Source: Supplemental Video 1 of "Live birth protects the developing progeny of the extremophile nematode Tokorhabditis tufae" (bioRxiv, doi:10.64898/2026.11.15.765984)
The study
The authors study the reproduction, anatomy, behaviour and stress tolerance of T. tufae, a nematode isolated from Mono Lake (California), which is salty, alkaline and rich in arsenic. They compare it with other nematodes, including Caenorhabditis elegans and Auanema species.

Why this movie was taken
It is part of the basic description of how this species reproduces. It shows a day-2 adult (the age of peak reproduction); no mutant or treatment is mentioned, so it is presumably the wild-type strain. According to the methods, adults were placed in NGM buffer on a 2% agarose pad and recorded through a 10x objective on a moving-stage microscope that tracks the animal, so the background may shift as the stage moves. Single greyscale panel, no fluorescent marker. The recording is described as real time; there is no printed clock, and the methods give 20 or 120 frames per second depending on the camera, so the exact interval in this file is unsure. Scale bar 0.2 mm.

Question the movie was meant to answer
How does a T. tufae adult release its progeny, and in what form?

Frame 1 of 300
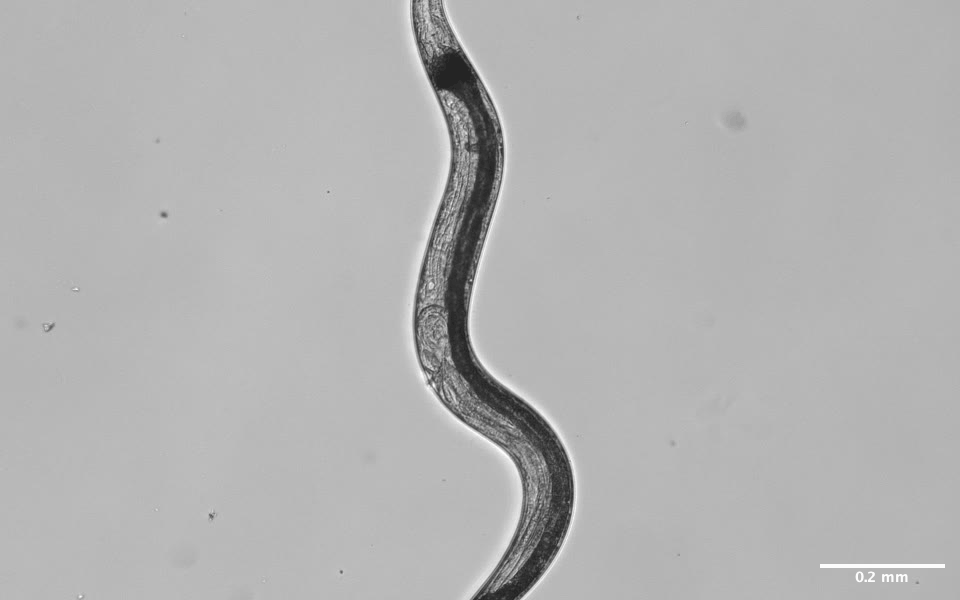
The animal is an egg- and sperm-supplied brood chamber as much as a worm: a day-2 *T. tufae* adult whose uterus appears to hold offspring well past the egg stage. The gut, dense and light-absorbing, runs along the dorsal side, widest at what is probably its front end, behind the pharynx. The paler ventral tube beside it is the reproductive tract, and it leads to the vulva, the small notch on the outer curve at mid-body.

In *C. elegans*, embryos are normally laid in eggshells when vulval and uterine muscles, driven by the HSN and VC motor neurons, contract together and open the vulva. Earlier work described *T. tufae* as live-bearing, so the movie asks whether young leave as eggs or as larvae, and whether they are pushed out or crawl out.

At this moment the vulva looks closed and no progeny are outside. Just in front of it lies a coiled, worm-shaped offspring within a rounded outline; whether a shell or membrane still encloses it cannot be resolved. Long parallel contours fill the uterus on both sides of the vulva, most likely uncoiled larvae packed lengthwise, so hatching has probably already happened inside the mother. The mother holds a smooth crawling-type bend.

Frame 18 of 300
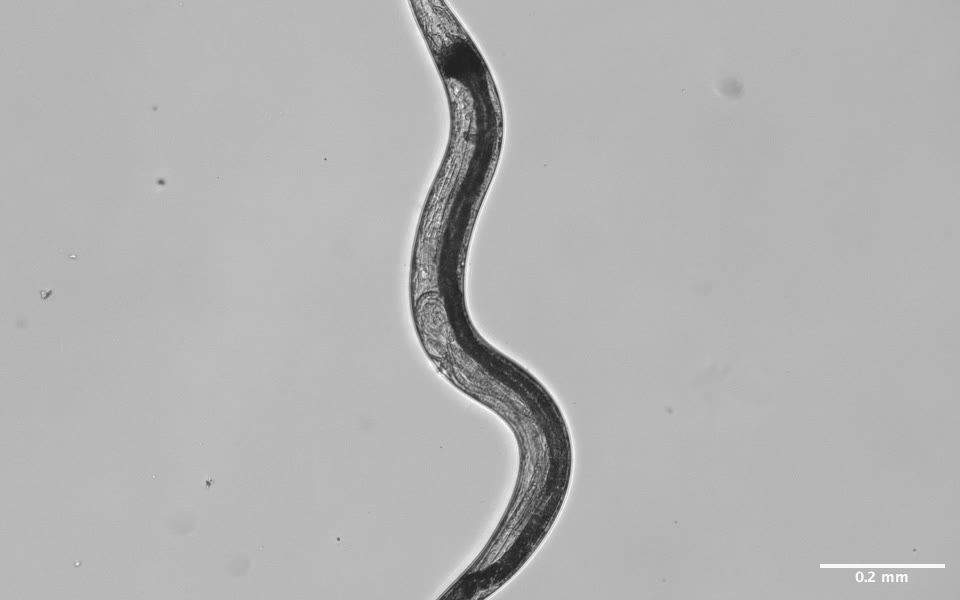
The mother crawls slowly with a coiled offspring held just ahead of the vulva, and nothing is born. Against fixed specks on the pad, her vulva slides about 0.04 mm through its bend toward the rear end. If the front end was identified correctly, she is gently backing up. Body-wall muscles on opposite sides presumably drive this by contracting alternately.

The coil keeps its place and size, and its nested rings, already concentric at the start, change only slightly. Neighbouring folds in the uterus change nearly as much as her flank bends, so these small shifts do not yet show that the offspring is moving by itself. In *C. elegans*, late embryos move inside the eggshell, so even clear motion would not show that this one has hatched. The vulva still looks closed, with no bulge or progeny outside.

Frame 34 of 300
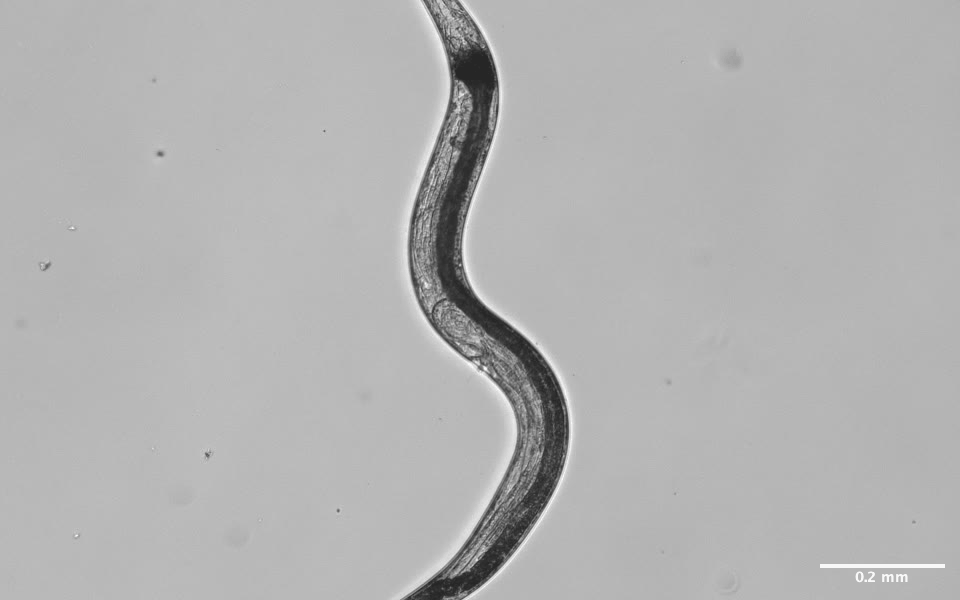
The mother keeps backing up, carrying the coiled offspring with her, but no birth has begun. Measured against specks on the pad, the vulva has travelled roughly 0.08 mm rearward along her track, while her bends stay nearly fixed on the agarose. Her body is therefore sliding through its own curves with little slip, and the vulva has passed from the outside of one bend into the straighter stretch before the next. Body-wall muscle there must be changing from one side's contraction to the other's, which probably squeezes and releases the uterus.

The offspring has not come closer to the exit: its front edge shifts by about 0.01 mm, forward if anything and together with the uterine contents ahead of it, as a change of bend would produce. Its rings remain concentric, so the coil is intact. The vulval lips show bright, refractile points but no clear gap or protruding young; those points were already faintly present, so they are not evidence of opening.

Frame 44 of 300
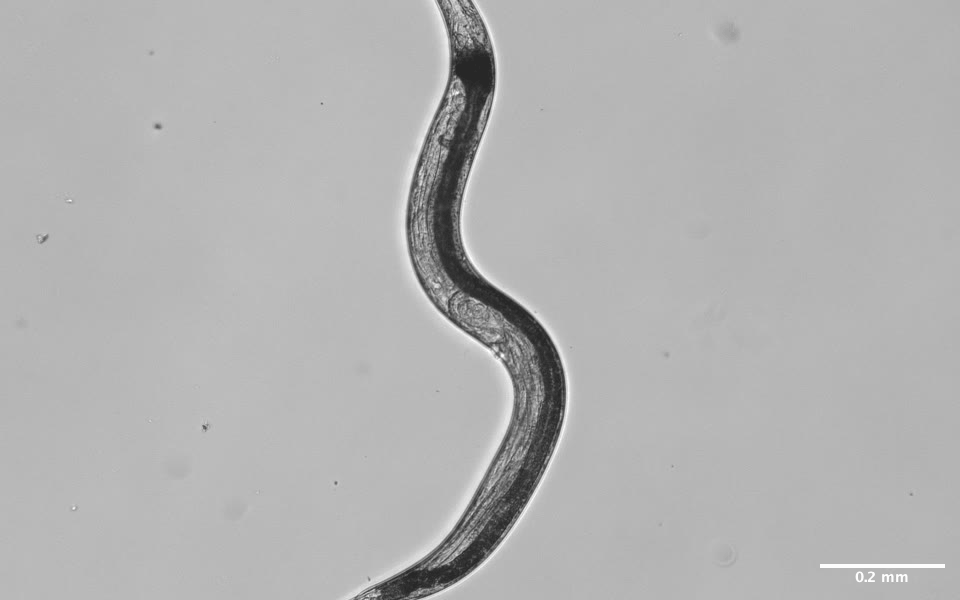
The mother continues to back up and the vulva is now entering the inside of the next bend, yet she still retains her young. Relative to specks on the pad, the vulva advances roughly 0.04 mm rearward while the bends stay almost in place, so she is still sliding along her own curved path. As the flank around the vulva becomes concave, ventral body-wall muscle there is probably shortening and its dorsal partner lengthening. This flexes the uterus without visibly opening the exit.

The offspring stays coiled in its oval outline and comes no nearer the vulva. Its rings keep their nested order, so the changing bend has neither unwound it nor pushed it out. A curved fold lies between the coil and the vulva. It could be part of this offspring or of a neighbour, and nothing crosses the vulval lips.

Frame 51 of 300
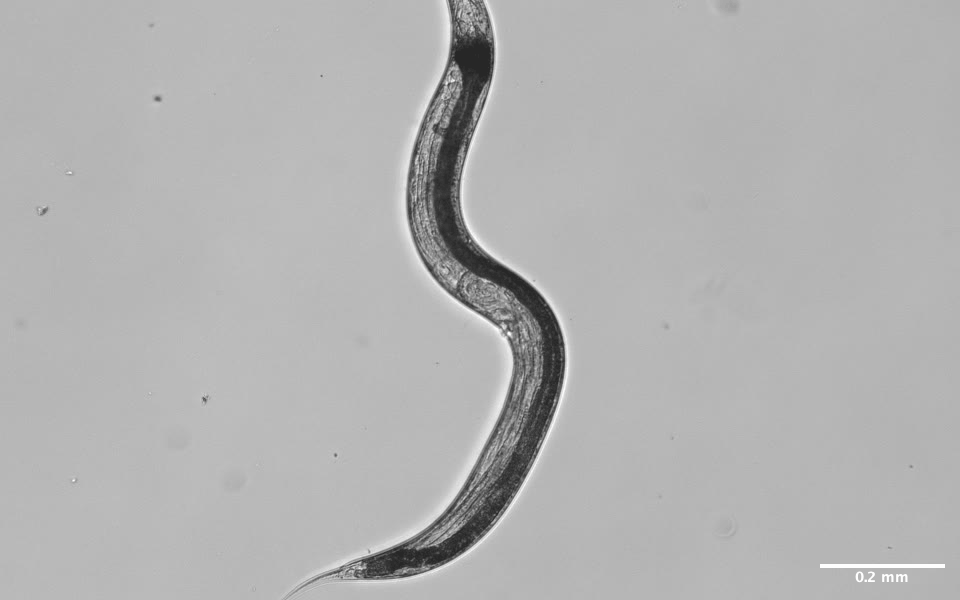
The mother keeps reversing and retains her brood, and her direction is now settled: a long, finely tapering tail has come into view behind the dense gut. That confirms that the wide gut region is at the front and that she is backing up, as inferred earlier. The plain pointed tail, with no visible male fan, fits an egg-producing adult. Against the pad she has slid only about 0.01-0.02 mm rearward, and the vulva sits deeper in the concave bend, where ventral muscle is probably contracted.

The pale tract holding the lengthwise contours reaches almost to the gut's hind end, so the brood appears to occupy most of her posterior half. The coiled offspring is not nearer the vulva. Measured along her body, its front edge has crept forward by about 0.02 mm since the start, while a landmark on the gut keeps its distance from the vulva. It may be spreading within the uterus, although shortening of the concave flank could contribute. The vulva shows no clear gap and no progeny have emerged.

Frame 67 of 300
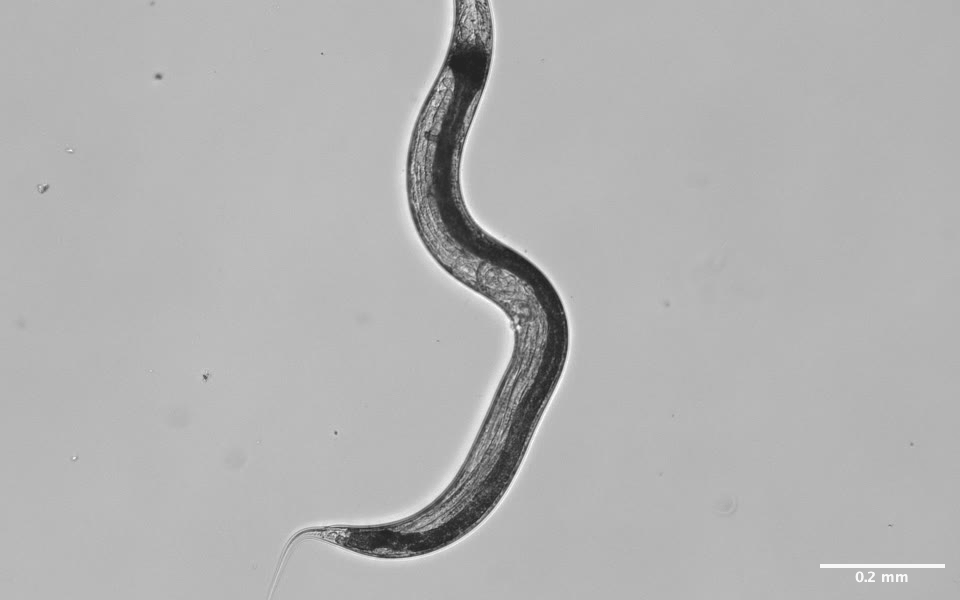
The mother is still reversing and holding her brood, and she is now forming new bends behind the vulva. Relative to specks on the pad, the vulva has slid another 0.03 mm or so rearward. The straight stretch behind it has developed a shallow dorsal hollow, which sharpens the ventral bend at the vulva. Dorsal muscle there is probably beginning to contract; in *C. elegans*, waves that drive backward crawling travel from tail to head. The thin tail also hooks dorsally, but that may be passive buckling as she pushes it across the agarose.

The coiled offspring now probably moves by itself. Its inner rings lose their earlier pattern and the coil stretches along her axis, with its front edge creeping about 0.01 mm farther from the vulva. The uterine contents ahead of and behind it change much less over the same interval, so bending or focus alone is a weaker explanation. The tighter ventral bend has not forced it out: the vulva shows no gap and nothing protrudes.

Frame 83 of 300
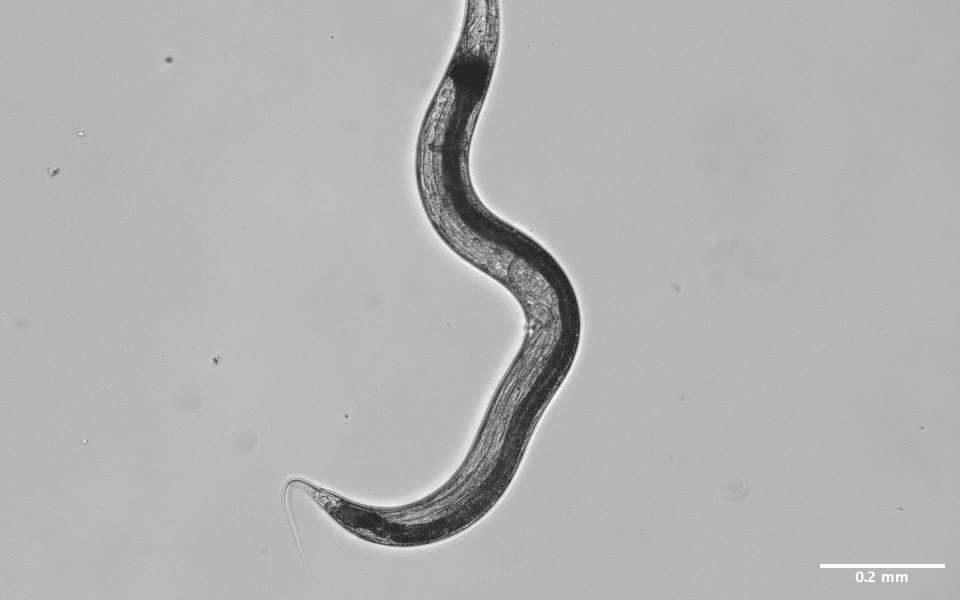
The mother has turned the hollow begun behind the vulva into a real reversal wave, and she still holds her brood. The dorsal side there is now clearly concave, while the hind end lifts toward her ventral side. Dorsal muscle is therefore probably shortened in mid-posterior and ventral muscle near the rear, setting the next bends for her body to follow. The vulva slides only about another 0.03 mm rearward relative to the pad, while the tail base moves farther as it swings.

The fine tail has folded into a tight hook with its tip trailing away from the swing. This supports passive bending by drag on the agarose rather than active steering.

Inside her, the coil begins to open on the side facing the vulva. A long, nearly straight edge now slopes from its ventral side down to the gut almost opposite the lips, probably one larva's outer turn unwinding, though a neighbour could contribute. The coil's front edge stays well ahead of the vulva. The vulva shows no gap, so locomotor bending is still not expelling young.

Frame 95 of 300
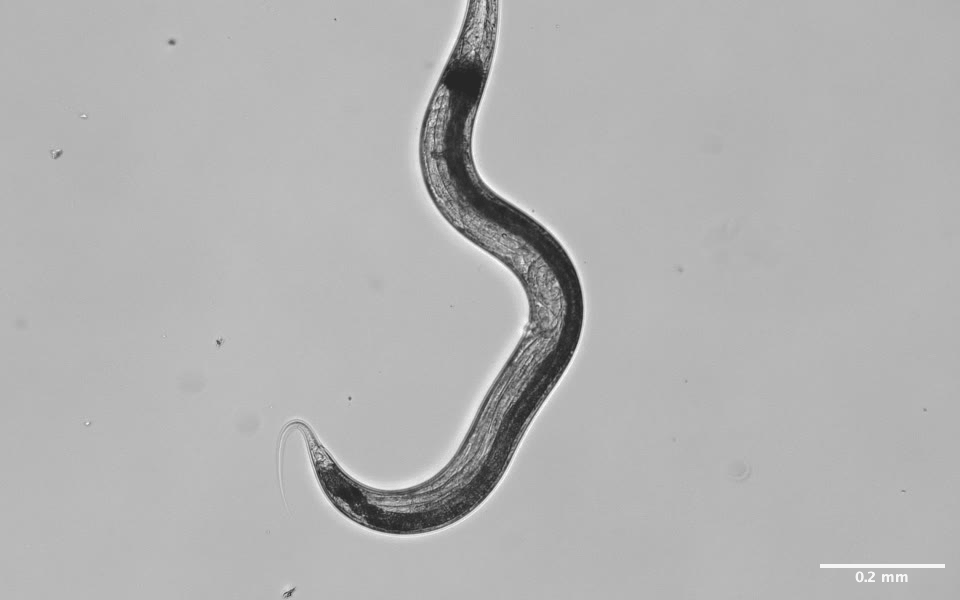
The mother carries the reversal wave into a deep ventral curl of her hind end, still without releasing young. Relative to the pad, her vulva slides about another 0.03 mm rearward, while the tail base swings roughly 0.04 mm toward the ventral side. The gut's front end follows by a similar distance, so the whole body is feeding backward through its bends. Ventral muscle near the rear is probably shortening further, with dorsal muscle still contracted just ahead of it. The fine tail's tight hook opens into a broader arc, again trailing the swing, as expected of a flexible filament dragged over agarose.

The coil continues to unwind toward the exit. The edge sloping from it to the gut lengthens, and faint contours along the gut now approach the tissue just inside the lips, while the coil's rings blur into longer folds. The contents ahead of and behind it change much less, which favours a larva moving by itself over reshaping by the concave flank. The vulval lips show no gap, so even this stronger hind-body flexion has not expelled any young.

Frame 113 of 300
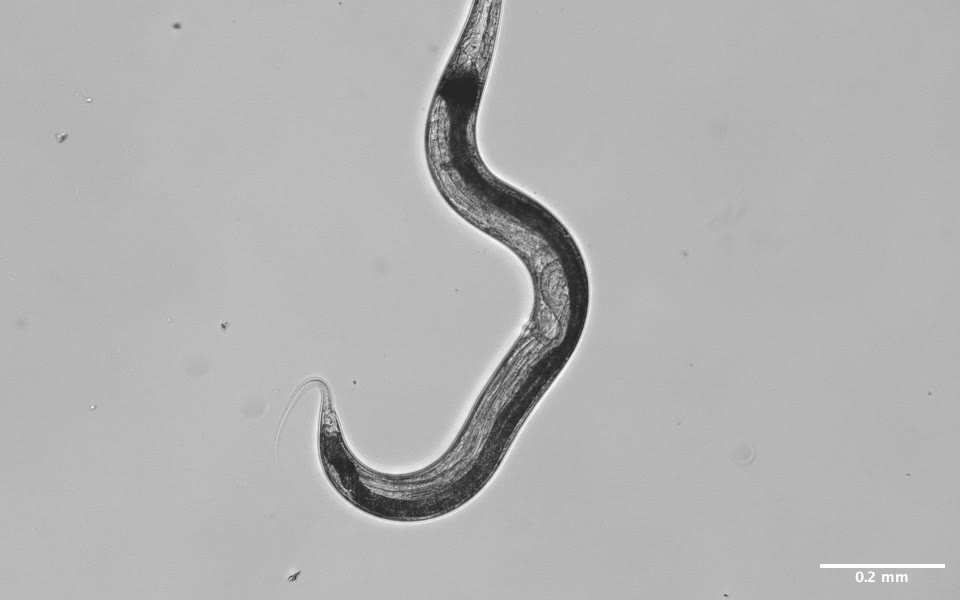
A larva now appears to take up the birth position, reaching from the forward coil to the vulva. A slender, worm-like band runs from just inside the vulval lips across the uterus, bends along the gut and climbs forward over the coil. It is about 0.01 mm wide, as expected of a larva, and its S-shaped course continues the edge that had been unwinding from the coil. The rounded, sharply outlined lobe opposite the lips is the pocket enclosed by this bend, filled by other folds that may belong to a sibling. The gut is narrowed and pushed dorsally where the band crosses it.

Because the band's end lies at the lips, the larva is probably threading itself toward the passage by its own bending, though uterine muscle squeezing it rearward cannot be excluded. Maternal bending alone is a weaker explanation, since earlier bends produced no such band. The mother still backs up, her vulva sliding about 0.02 mm against the pad as her hind end curls further ventrally. The lips show no clear gap and nothing is outside, so this is positioning before birth rather than birth itself.

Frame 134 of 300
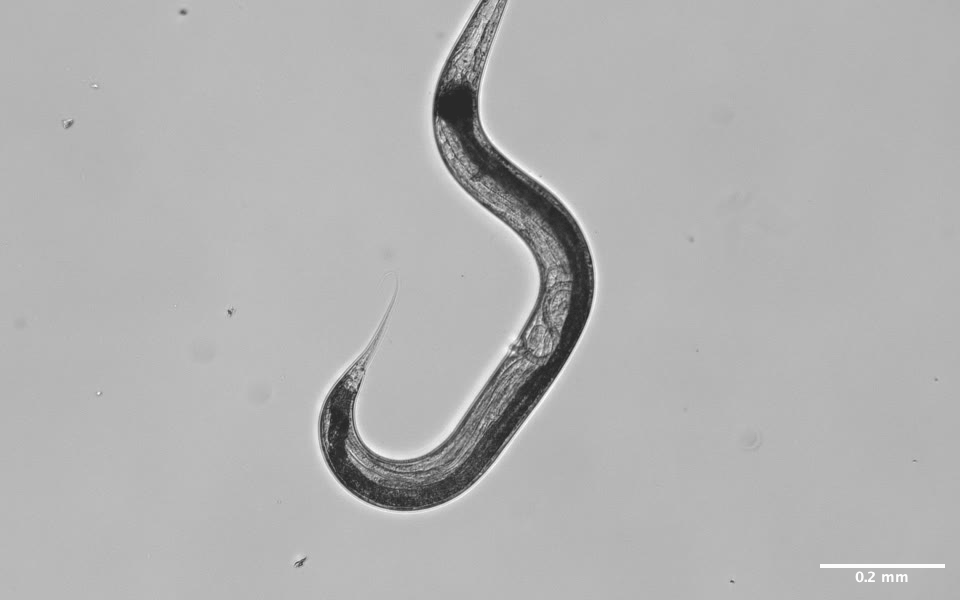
The mother keeps a larva at the threshold of the vulva without yet releasing it. The slender S-shaped body becomes clearer: a finely striated band crosses the uterus just behind the lips, bends along the gut and passes forward as the coil's outer turn. Its striations and width fit a larva whose front end is already at the vulval passage, although no tip is visible outside. The pocket it encloses rounds up into a sharply outlined ring about 0.04-0.05 mm across, with folds inside that probably belong to a sibling. Refractile material joins the band's end to slightly prominent lips.

She also backs up farther than in recent intervals: the vulva slides about 0.06 mm against the pad, leaving the ventral bend for straighter body. Band and ring both persist as that flank straightens, further weakening bending as their cause. Her hind end curls forward, and the fine tail's folded hook unrolls progressively until it is nearly straight, again fitting passive drag.

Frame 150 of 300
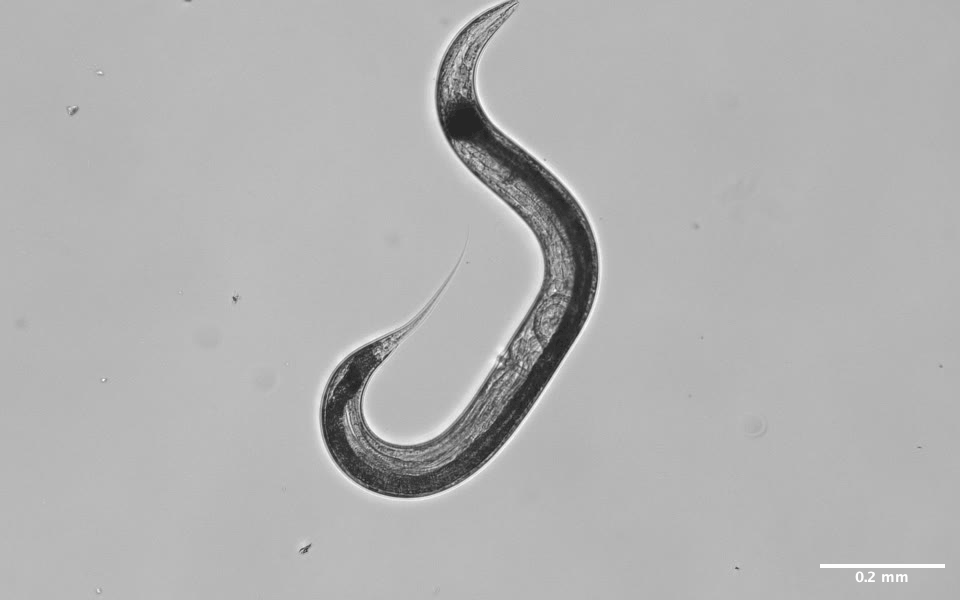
The larva at the vulva holds its position without being born. Its striated front stretch still crosses the uterus at the lips, and its rear still arches over the coil, so it has stayed lined up with the exit rather than being pushed steadily through it. The stretch joining these two parts becomes hard to follow where it lies against the gut, perhaps because the straightening body brings it under the dense gut. The ring it enclosed narrows and loses its clean edge, breaking up into overlapping folds. A sibling shifting inside that pocket, or the lined-up larva tightening its bend, could produce this. The lips keep their refractile points and a slight prominence, with no clear gap or protruding tip.

The mother backs up another 0.05 mm or so against the pad, and the flank around the vulva is now nearly straight. Strong ventral bending is therefore not needed to keep the larva in place. Her slender, tapering head enters view, bent dorsally ahead of the gut's dense front end, and her thin tail straightens further.

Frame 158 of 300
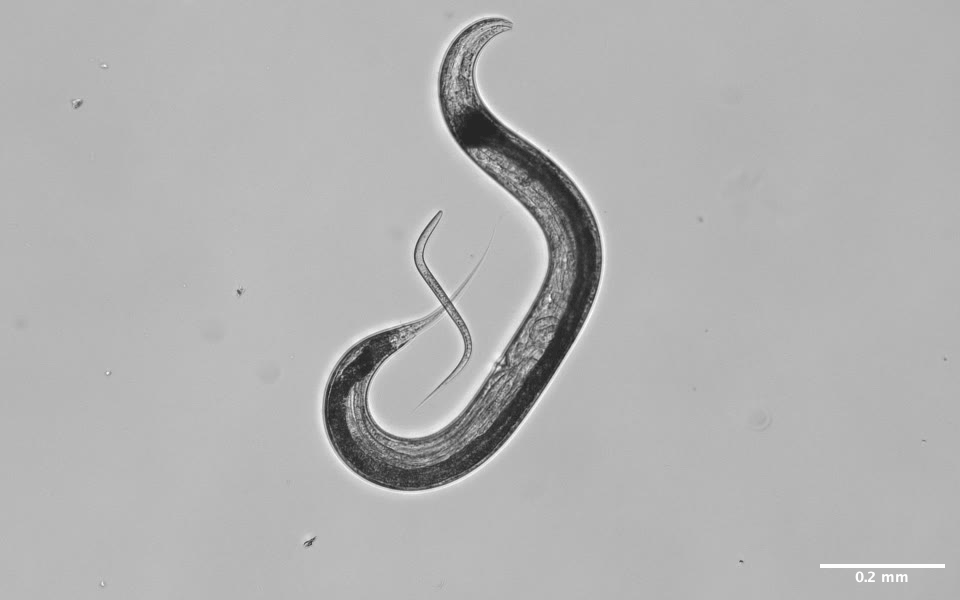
The mother gives birth to a live, free larva, without a visible eggshell, so at least this offspring hatched before leaving her. The vulval lips bulge slightly, then a blunt tip emerges, the head end. Roughly 0.08 mm is out one frame later, and the whole larva, nearly 0.4 mm long, is free two frames after that, tail last.

It is the larva that had been lined up at the exit. While its front is outside, its trailing body can be followed from the vulva along the ventral side and around the front of the coil, and that outer turn disappears as the larva leaves. A smaller coil and other folds remain, so siblings still fill the uterus. The lips close again at once.

Emergence accelerates sharply, while the mother slides only about 0.02 mm backward and no vulval twitch precedes it. The burst alone cannot separate maternal squeezing from larval thrust. In a companion recording a larva also leaves, head first, from a mother killed with detergent, though far more slowly. Live maternal muscle is therefore not essential. The larva probably drives its own exit, with a living mother's pressure or more pliant passage perhaps speeding it.

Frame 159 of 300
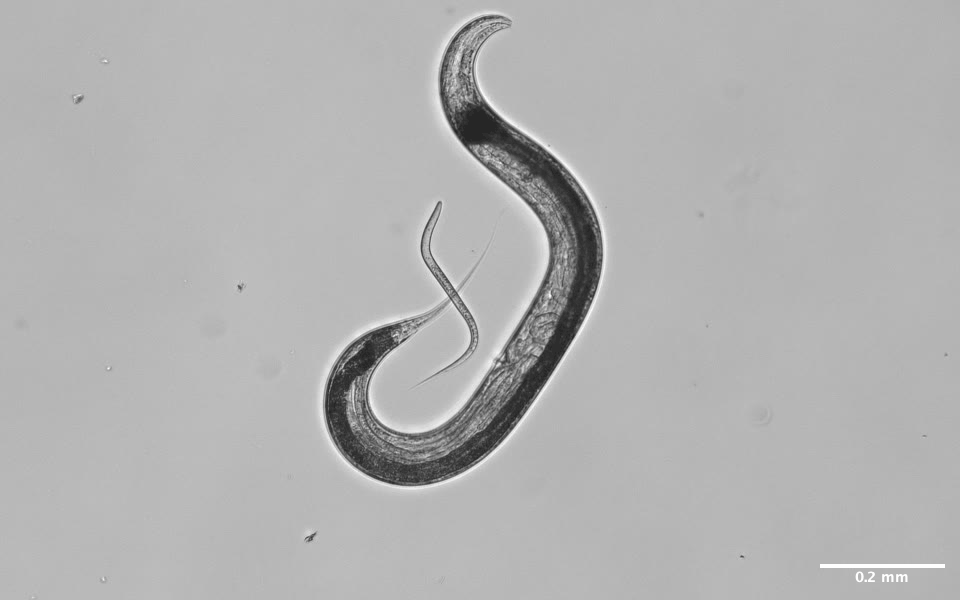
The newborn larva is already bending its own body, which shows that its neuromuscular system works at birth. Against the pad, its thin tail end sweeps about 0.03 mm in one frame, while the bend just ahead of the tail deepens and shifts roughly 0.01 mm toward the mother's flank. Its head moves less than 0.01 mm. Because different parts move by different amounts and in different directions, active body-wall muscle contraction is more likely than passive drift, though elastic recoil or stirred fluid could add to it over so short a time. The bending has not yet carried it away. No shell or membrane surrounds it or ties it to the mother. Its clear front and granular mid-body are probably pharynx and gut.

The mother's vulva remains closed and slides only slightly backward. The coil in front of it and the lengthwise contours behind it stay in place, so no second birth has begun.

